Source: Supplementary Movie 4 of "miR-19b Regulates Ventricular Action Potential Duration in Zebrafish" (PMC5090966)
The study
The authors lower the microRNA miR-19b in zebrafish embryos, by injecting an antisense morpholino (MO19b) at the one-cell stage or by CRISPR/Cas9, and test heart function and cardiac electrical activity.

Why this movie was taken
It belongs to a drug test at 48 hours post fertilization. Embryos are bathed in terfenadine, which blocks the repolarizing potassium current IKr, at 30 µM, a dose chosen because it has no observed effect in wild-type larvae. Movies 3 and 4 are cited together for this test. Movie 4 is most likely the MO19b-injected embryo and Movie 3 the control-injected one, but the caption does not say, so this is unsure. Single greyscale transmitted-light view of a live embryo; no fluorescent marker is visible, although the paper used Tg(myl7:GFP) fish for this treatment. No label, clock or scale bar is visible in the two frames checked; the strip at the right edge is probably part of the recording software. Frame interval not stated.

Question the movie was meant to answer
How do the heart chambers beat in this embryo in the presence of the drug?

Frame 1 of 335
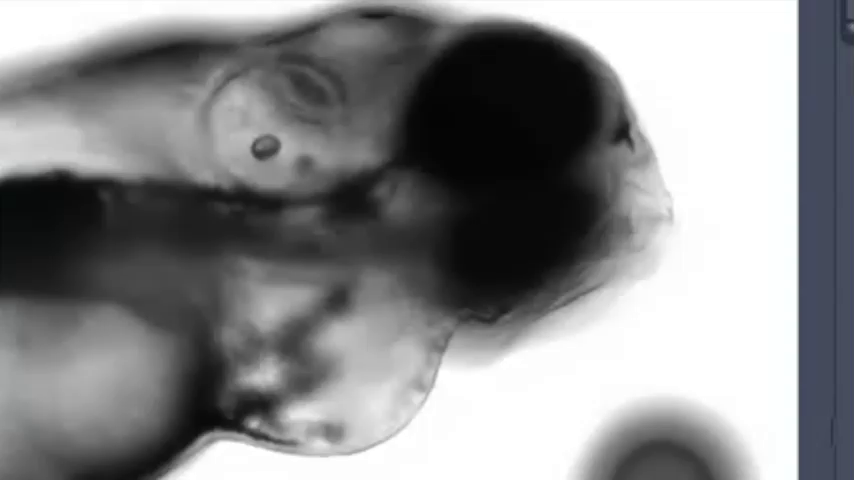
In this embryo, a two-chambered heart lies between yolk and head, working as a pump and as an electrical circuit. Normally, pacemaker cells at the venous pole near the yolk fire first. The impulse spreads through the atrium, pauses at the atrioventricular canal and then excites the ventricle, which ejects blood toward the head. Each myocyte must repolarize before it can fire again, and IKr carries much of that outward potassium current. Terfenadine blocks IKr, so the test asks whether this heart has the spare repolarizing capacity to tolerate a dose harmless to wild types. If the ventricle repolarizes too slowly, it could miss alternate atrial impulses, giving 2:1 block.

The heart already looks abnormal: the pericardial cavity bulges as a large, clear, fluid-filled sac below the head, indicating oedema, and the heart crosses it as a narrow, stretched dark band from the yolk side toward the head, with little sign of compact, looped chambers. Poor pumping or a looping defect probably contributes, which fits miR-19b loss but does not prove the embryo's identity or separate it from a drug effect. The otic vesicle, with its otoliths, and the pigmented eyes have formed, so development is not grossly arrested. One frame cannot show rhythm or conduction.

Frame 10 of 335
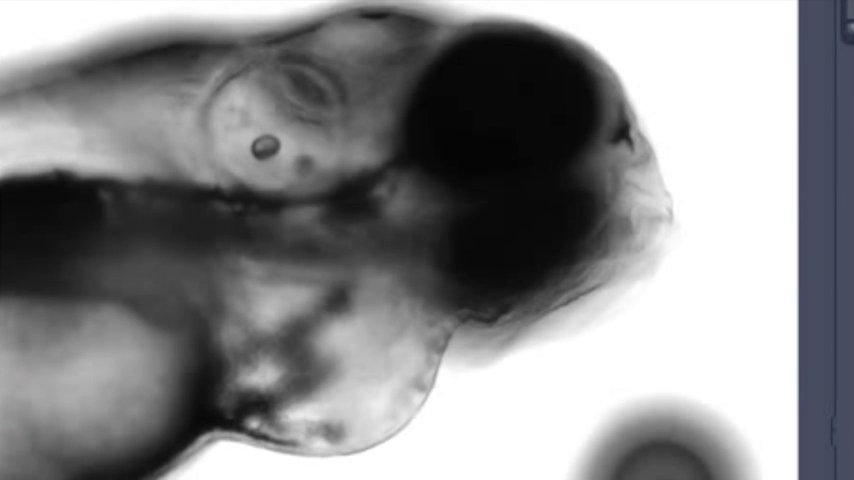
The heart makes no contraction over these nine frames, but it is probably still filling slowly. The middle of the band darkens a little and steadily, as a relaxed chamber would if blood kept trickling in, while the pale gap nearest the yolk shrinks slightly. The narrow, head-directed segment, probably outflow, keeps the same outline. The change is gradual and in one direction, so passive filling or slow relaxation fits better than a weak beat.

The frame interval is unknown. At ordinary video rates this stretch would last about a third of a second, less than a typical cycle at this age, so the heart may simply be in diastole. A ventricle held refractory by slow repolarization would also look quiet, as would one that contracts poorly, so this interval cannot separate these. The pericardial sac remains equally distended, as expected for oedema, which builds up over hours.

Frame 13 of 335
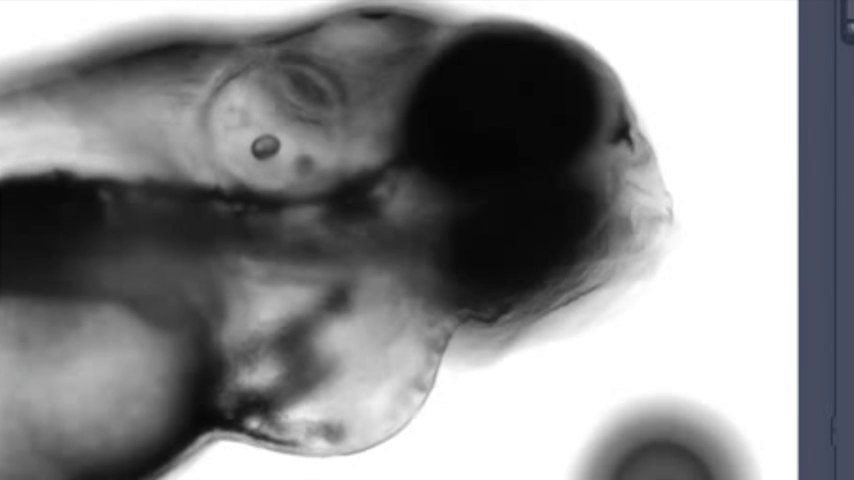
The atrium probably contracts now, pushing blood toward the atrioventricular canal. The hazy tissue on the yolk-facing side of the heart tube clears abruptly, mostly in the last frame, and the pale space beside it opens. At the same moment the middle of the band darkens and forms a cleaner, thicker strip leading into the narrow segment, and the pale gap near the yolk shrinks. One limb clearing while the next darkens is what a chamber emptying into its neighbour would show, because blood absorbs transmitted light.

A wall drawing inward or rotating out of focus could look the same. The head-directed end keeps its outline, so there is no clear ejection. The ventricle is probably receiving blood before its turn to fire, and conduction block cannot be judged until several atrial and ventricular beats can be matched. The pericardial oedema is unchanged.

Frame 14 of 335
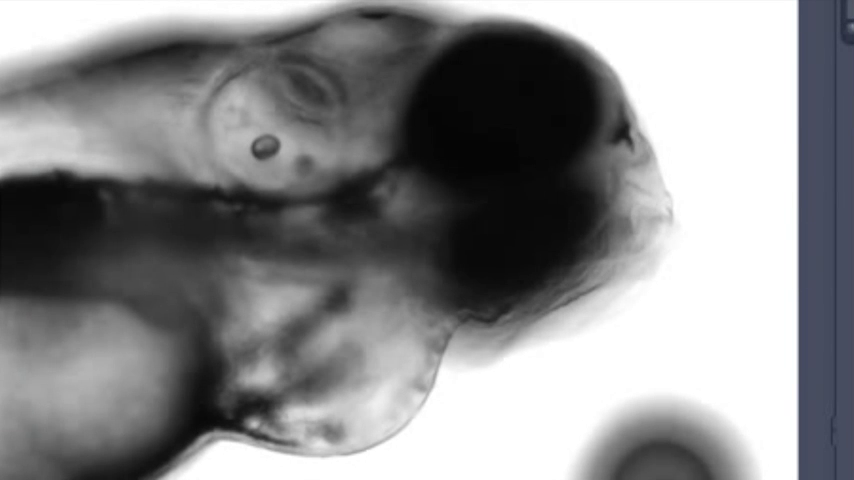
The heart now makes its first abrupt movement, probably part of a real beat. Within one frame the dark middle of the tube splits: a thinner strip still runs to the head-directed end, while a separate, fainter lobe extends from the yolk-side base into the pericardial cavity, with a pale gap between them. Such a fast change suggests muscle contracting or recoiling, unlike the slow drift before it.

One reading is that the ventricle narrows and empties as the atrium moves away or refills. Alternatively, the strip and lobe are opposite walls of one relaxing chamber, and the gap is a lumen holding few blood cells. The head-directed end hardly moves, so I cannot confirm ejection. The earlier picture of a single stretched band was too simple, since it probably included two overlapping limbs or walls. One event shows the heart is mechanically active, but not its rhythm or atrioventricular ratio.

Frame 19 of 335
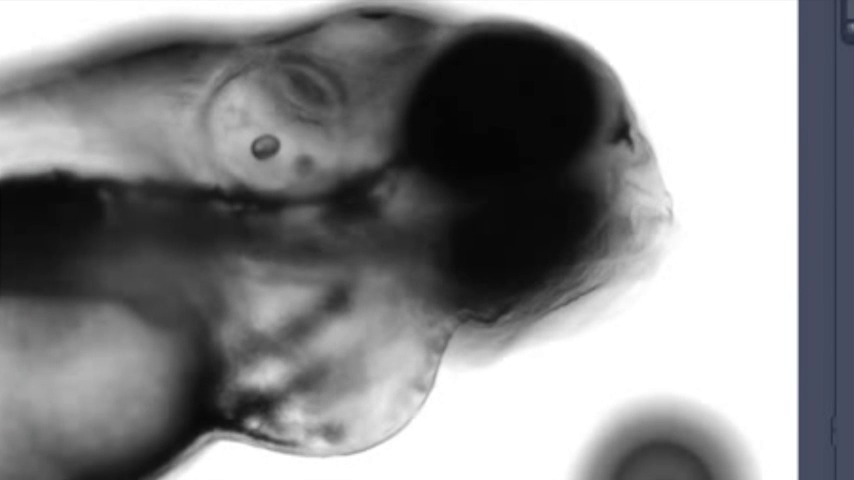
The heart finishes its contraction and then begins to relax. The lobe keeps extending for about two more frames, reaching its furthest point near frame 16, and then its far part fades slowly, leaving its darkest tissue near the yolk-side base. A fast movement out and a slow return fit myocytes shortening quickly and letting go of tension as calcium falls. The pale gap between strip and lobe widens and the strip becomes thinner, as expected if blood has left this part of the heart.

The hazy tissue on the yolk side of the strip, which cleared at frame 13, is back by frame 16, so the atrium is probably relaxing and taking in venous blood while the ventricle is still contracted. The gap could instead be the lumen of one chamber whose walls move apart without dark blood filling it, and rotation remains possible. The head-directed end stays fixed, so ejection is still not shown. No second abrupt movement occurs, so rhythm and block remain untested.

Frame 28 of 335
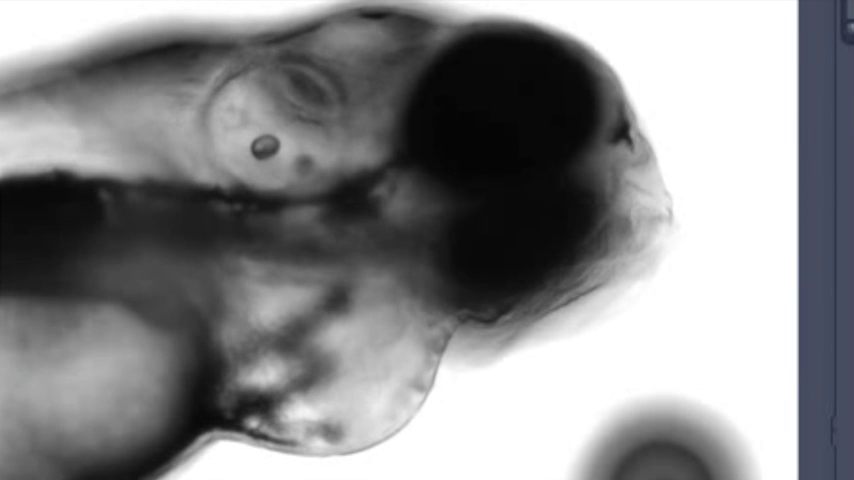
The ventricle continues to relax, with no sign of another beat. Between frames 19 and 25 the faint lobe loses its far end and shortens toward the yolk-side base, becoming darker and more compact. By frame 28 it almost meets the strip again, and the gap between them has largely closed. The return is smooth and slow, as expected of recoil after contraction.

The hazy tissue on the yolk side, which cleared when the atrium seemed to contract at frame 13, stays unchanged throughout. The lobe's retraction is therefore unlikely to be an atrial beat. Relaxation also looks incomplete: the tissue just below the strip's middle remains as pale as just after the contraction, so little blood seems to have re-entered this part of the heart. A ventricle still partly contracted, or one relaxed but waiting for the atrium to fill it, would both look like this. The next test is whether the next atrial contraction is followed by a ventricular one; a missing one would raise the possibility of block.

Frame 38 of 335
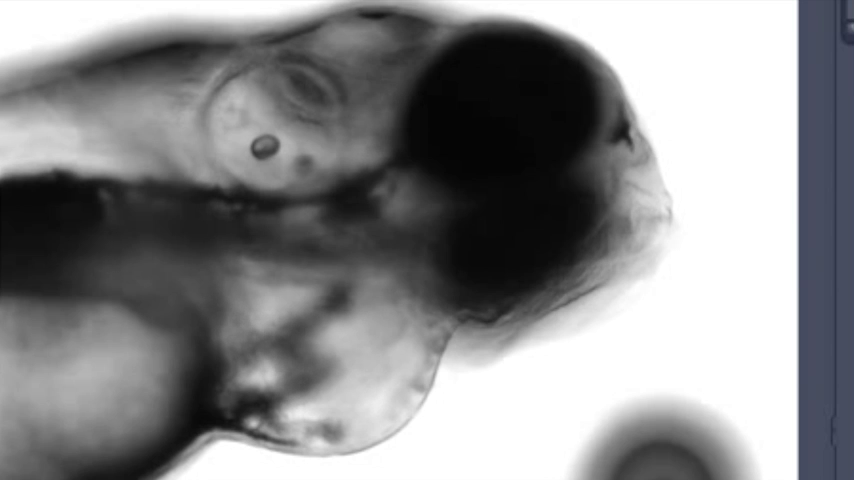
The atrium probably contracts again and the ventricle does not answer. At frames 30 to 31 the hazy tissue on the yolk side of the strip clears abruptly, as much as it did before the contraction at frame 14, and the middle of the strip darkens at the same time, as if blood were pushed through the atrioventricular canal. By frames 34 to 36 the haze is back, so the atrium has relaxed and is refilling. The lobe broadens slightly but never swings into the pericardial cavity, and no pale gap opens between it and the strip.

This contraction comes about 18 frames after the first atrial one. Two similar inputs, one followed at once by a swing and one not, suggest that the impulse was blocked at the canal or met a ventricle still refractory. A single missed response could be chance, and rotation of the heart could mimic an atrial movement. The head-directed end stays still.

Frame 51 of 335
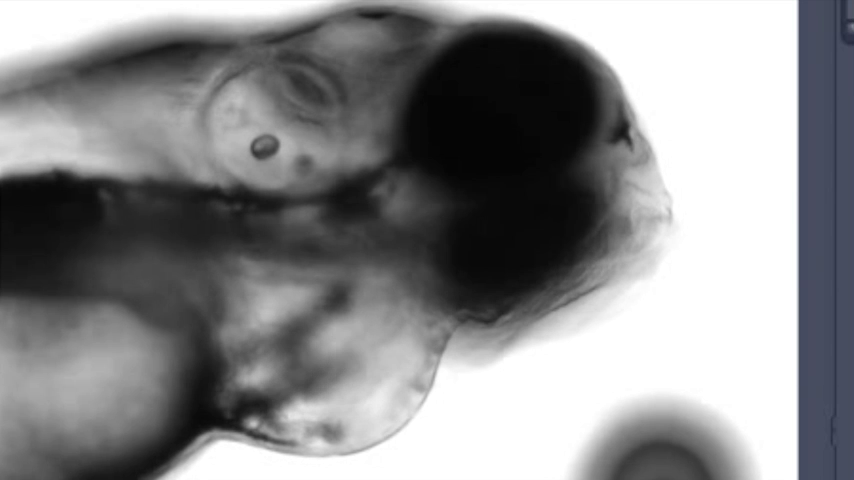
The heart fills quietly and then fires fully again. Up to about frame 47 the middle of the strip darkens slowly while the lobe beside it barely changes, as expected of passive filling. At frame 49 the hazy tissue on the yolk side clears and the strip becomes straighter and more continuous, probably an atrial contraction. By frame 51 the lobe swings into the pericardial cavity and a pale gap begins to open, so this time the ventricle probably answers.

This repeats the sequence of frames 13 to 14, giving a ventricular cycle of about 37 frames. The atrial contractions, near frames 13, 31 and 49, come about every 18 frames, so the one in mid-cycle went unanswered. That is the pattern of 2:1 block, although one complete cycle cannot show that it is stable. If playback is near video rate, the ventricle is slow for 48 hours. Prolonged ventricular refractoriness could drop alternate impulses, and so could a conduction defect at the atrioventricular canal.

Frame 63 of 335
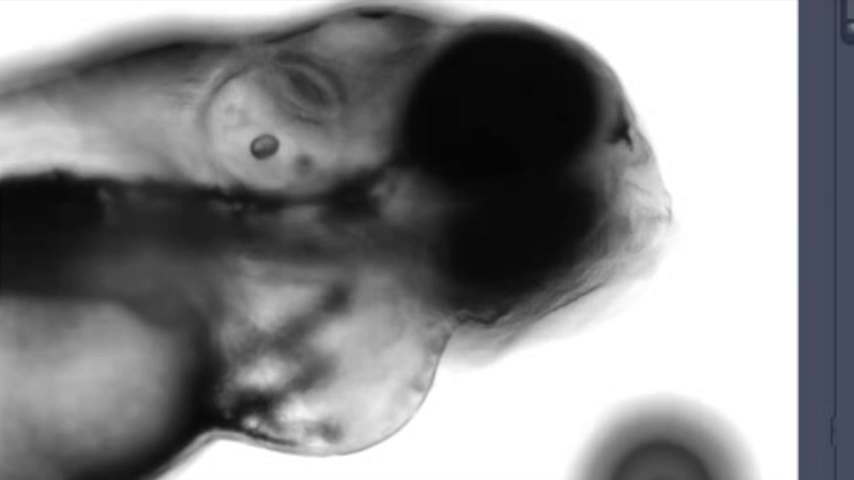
The heart repeats its first beat: a fast movement, then a slow return, as expected when myocytes shorten quickly and then relax as calcium falls. By frame 53 the lobe is fully swung into the pericardial cavity and the pale gap is open. The lobe's far part then fades through frames 55 to 57, and the strip thins and shifts toward the yolk side. By frame 63 the lobe is shorter, darker and thicker, drawing back toward the middle of the strip.

This matches frames 14 to 28 at nearly the same delays, supporting a cycle of about 37 frames and a stereotyped beat. The gradual retraction fits passive recoil or refilling, although slow atrial contraction remains possible. With a regular atrial pacemaker, a blocked extra beat in 2:1 block should fall near mid-cycle, around frame 68, so the coming frames matter more than this retraction. The head-directed end still barely moves, leaving ejection unproven.

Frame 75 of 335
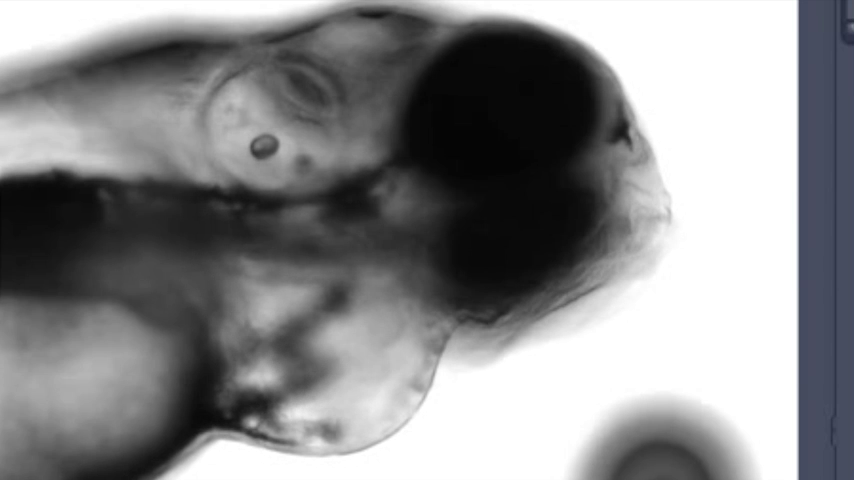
The atrium probably fires again in mid-cycle without a ventricular beat following. Around frames 67 to 71, the middle of the strip thickens and darkens while the hazy tissue on its yolk side thins, the same change that preceded the abrupt movements at frames 14 and 51. This time the lobe does not swing out: by frames 73 to 75 the haze returns, the strip draws back toward the yolk side and the lobe only broadens.

This falls near the predicted mid-cycle point, and frames 30 to 36 showed the same sequence one cycle earlier. Two unanswered atrial movements, each midway between ventricular beats, make 2:1 block likely. Prolonged ventricular refractoriness from reduced IKr could cause it, but neither repolarization nor embryo identity is visible here. Passive filling or rotation could still mimic an atrial beat, although a change that reverses within a few frames fits muscle better than filling. A ventricular beat near frame 88, after another atrial movement, would strengthen the case.

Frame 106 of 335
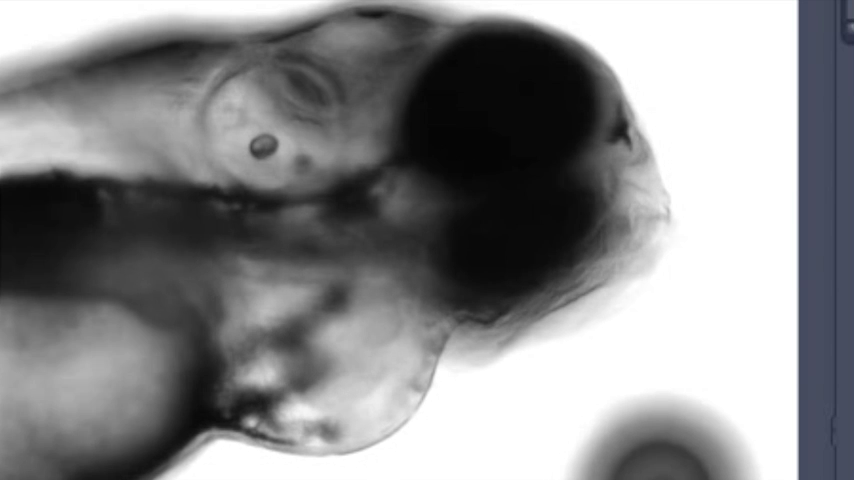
The ventricle fires again on schedule, directly after an atrial contraction. At frame 85 the middle of the strip is thick and joined to the lobe, as in a filled ventricle. At frame 88 the haze on the yolk side clears, probably atrial contraction, and from frame 89 the lobe swings into the pericardial cavity, with the pale gap open by 91. After beats at frames 14 and 51, this makes a third at about 37 to 38-frame spacing. Erratic block would not give such even intervals.

Recovery then repeats: the lobe fades by frame 96, draws back by frame 101 and is compact by frame 104. At frame 106 the haze begins to clear again and the middle of the strip darkens, about half a cycle after the beat, where the next atrial contraction is expected. Its outcome is not yet visible, but with two unanswered mid-cycle movements before it, 2:1 block is likely. The pericardial oedema persists and the head-directed end hardly moves, so the beats still give no clear evidence of ejection.

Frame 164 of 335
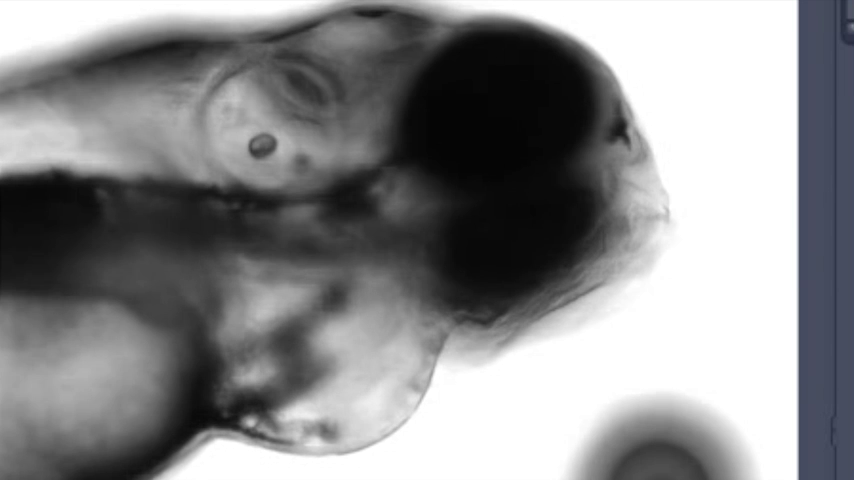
The atrium keeps firing twice for each ventricular beat, which strengthens the case for 2:1 block. The atrial contraction that began at frame 106 goes unanswered: the haze on the strip's yolk side is back by about frame 110 to 112 and the lobe never swings out. At frame 127 the haze clears again and the lobe swings into the pericardial cavity, reaching furthest near frame 130 and then fading and retracting through frames 136 to 141, the usual beat and recovery. Around frame 145 the middle of the strip darkens as the haze clears, but by frame 150 the haze has returned and the lobe only broadens. This reversal fits atrial contraction and relaxation better than passive filling, though rotation remains possible.

At frame 164, about 19 frames later, the haze clears and the strip darkens again, as just before earlier beats. The ventricle has not yet moved, so its period is nearer 38 frames than 37.

In explanted, paced zebrafish embryonic hearts, terfenadine lengthened the action potential so that only every other stimulus was answered [PMC7844309]. That is plausible here, but an atrioventricular conduction defect could look the same.

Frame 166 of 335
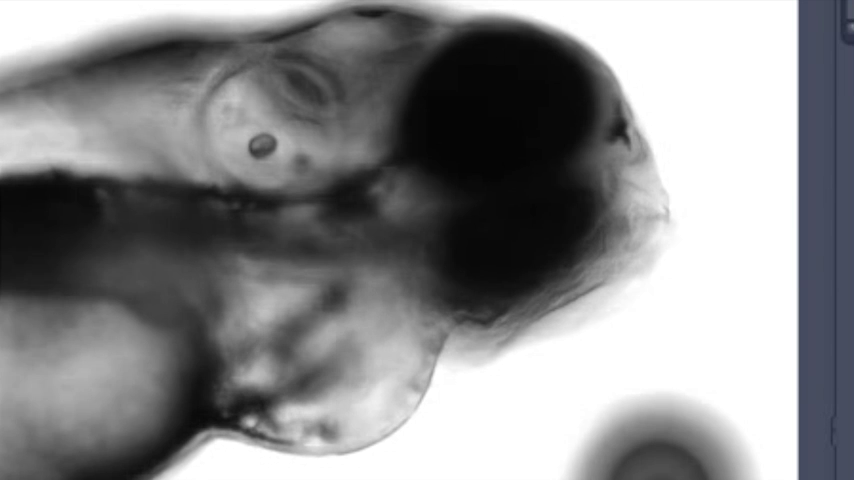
The ventricle probably fires now, answering the second of the two atrial movements in this cycle. Within two frames of the strip darkening at 164, the thick middle of the heart splits into a thinner strip and a lobe swung into the pericardial cavity, with a pale gap between them. The similar atrial movement near frame 145 led to no such swing, so two similar inputs, about 19 frames apart, had different outcomes. This is the clearest support yet for 2:1 block, though chamber identity still rests on inference.

Ventricular onsets near 14, 51, 88, 126 and 165 average about 38 frames apart, as fixed rather than erratic block would give. If refractoriness is the cause, the ventricle needs more than one atrial interval to recover but less than two, as delayed repolarization from reduced IKr could produce. A failing atrioventricular canal could also drop alternate impulses. The head-directed end stays in place, so ejection remains unproven.

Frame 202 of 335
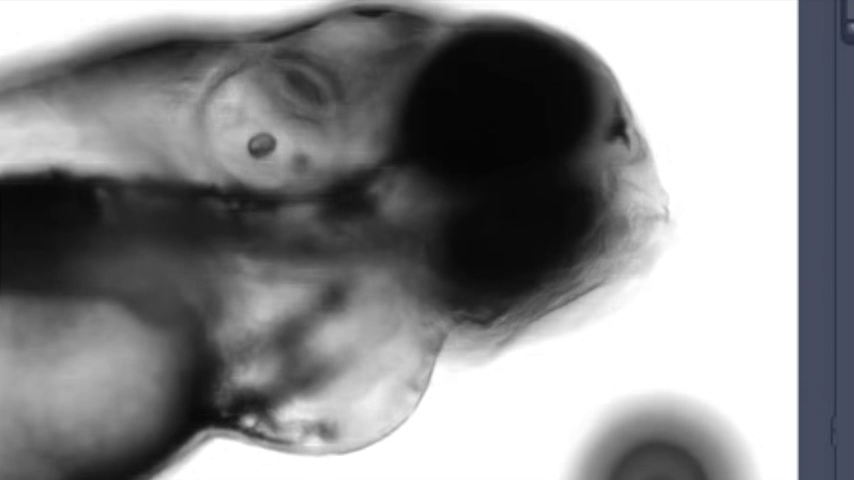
The heart completes another cycle with probably two atrial beats for one ventricular beat. After the contraction at frame 166, the lobe fades by 172 and is short and compact by 178, the usual recovery. By frames 182 to 184, about half a cycle later, the middle of the strip is dark and set off more cleanly from the haze on its yolk side, consistent with atrial contraction filling the ventricle. By 190 and 196 the haze is back and the lobe has rejoined the strip without swinging out, so this impulse probably went unanswered.

At frame 202 the strip straightens and the lobe begins to extend into the pericardial cavity, with a pale notch opening between them. The ventricle is probably starting its next beat, close to the frame 203 predicted by a 38-frame cycle. No other abrupt movement occurs within the cycle, and this regularity favours stable 2:1 block over random dropped beats. It still does not tell slow ventricular repolarization from an atrioventricular conduction defect.

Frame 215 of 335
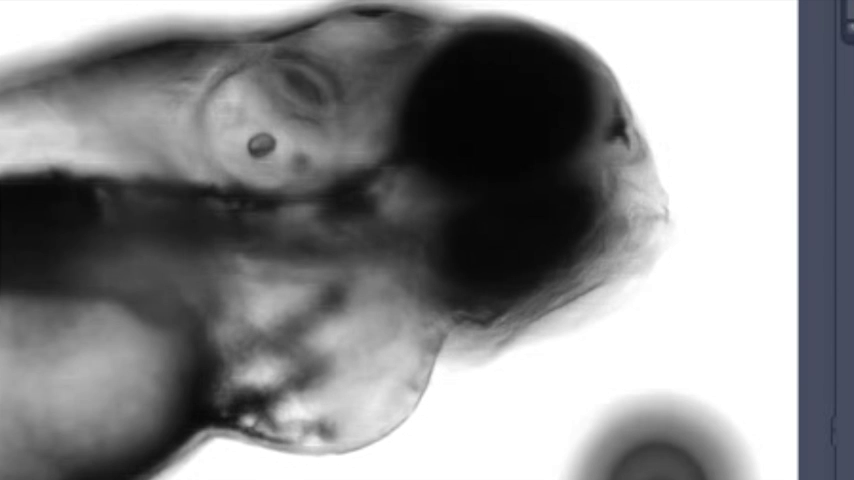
The ventricle completes the beat it began at frame 202 and then relaxes, with the same fast-then-slow sequence as before. By frame 204 the lobe has swung into the pericardial cavity and the strip has thinned, and the swing peaks near frame 206. The lobe's far part then fades by 209, and by 215 the lobe is short and dark and is closing back toward the middle of the strip. This puts six onsets about 38 frames apart, a constancy that fits fixed 2:1 conduction or one slow pacemaker.

At the peak, the tissue on the yolk side of the strip also darkens into a rounded patch, then becomes more diffuse. This could be atrium taking in venous blood, or blood pushed backward through the atrioventricular canal, but a turning wall would look similar. The head-directed end stays fixed, so forward ejection is still unproven. An unanswered atrial movement is expected around frame 222.

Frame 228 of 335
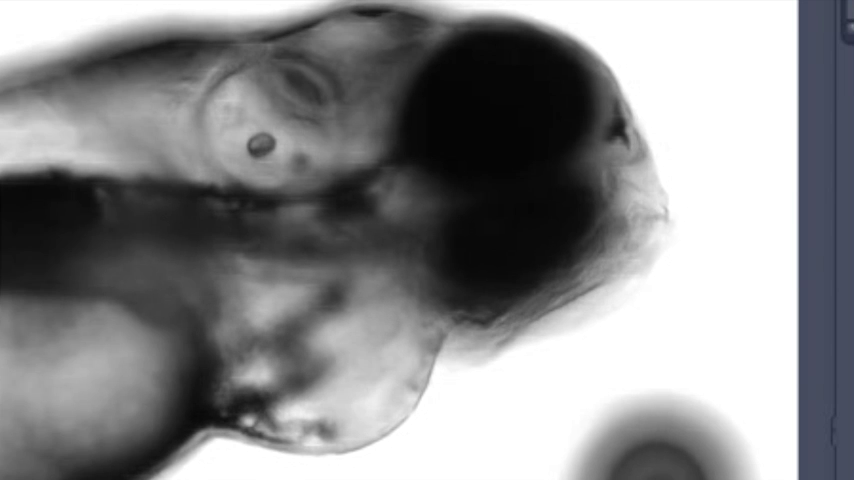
The atrium probably fires on schedule and the ventricle again fails to answer. The ventricle seems to finish recovering by frame 217, when the lobe is compact and the haze on the strip's yolk side is still present. Through frames 219 to 221 that haze thins while the middle of the strip thickens and darkens, as expected if atrial contraction pushes blood into the ventricle. By frames 224 to 226 the haze returns and the strip draws back toward the yolk, and by 228 the lobe has only broadened without swinging out.

The movement peaks within a frame of the predicted 222, about 19 frames after the last ventricular onset. This near-even spacing favours a regular pacemaker with alternate impulses blocked over early extra atrial beats. The impulse arrives just after mechanical recovery, when a slowly repolarizing ventricle could still be refractory, but failure at the atrioventricular canal remains possible. The next ventricular beat is due around frame 241.

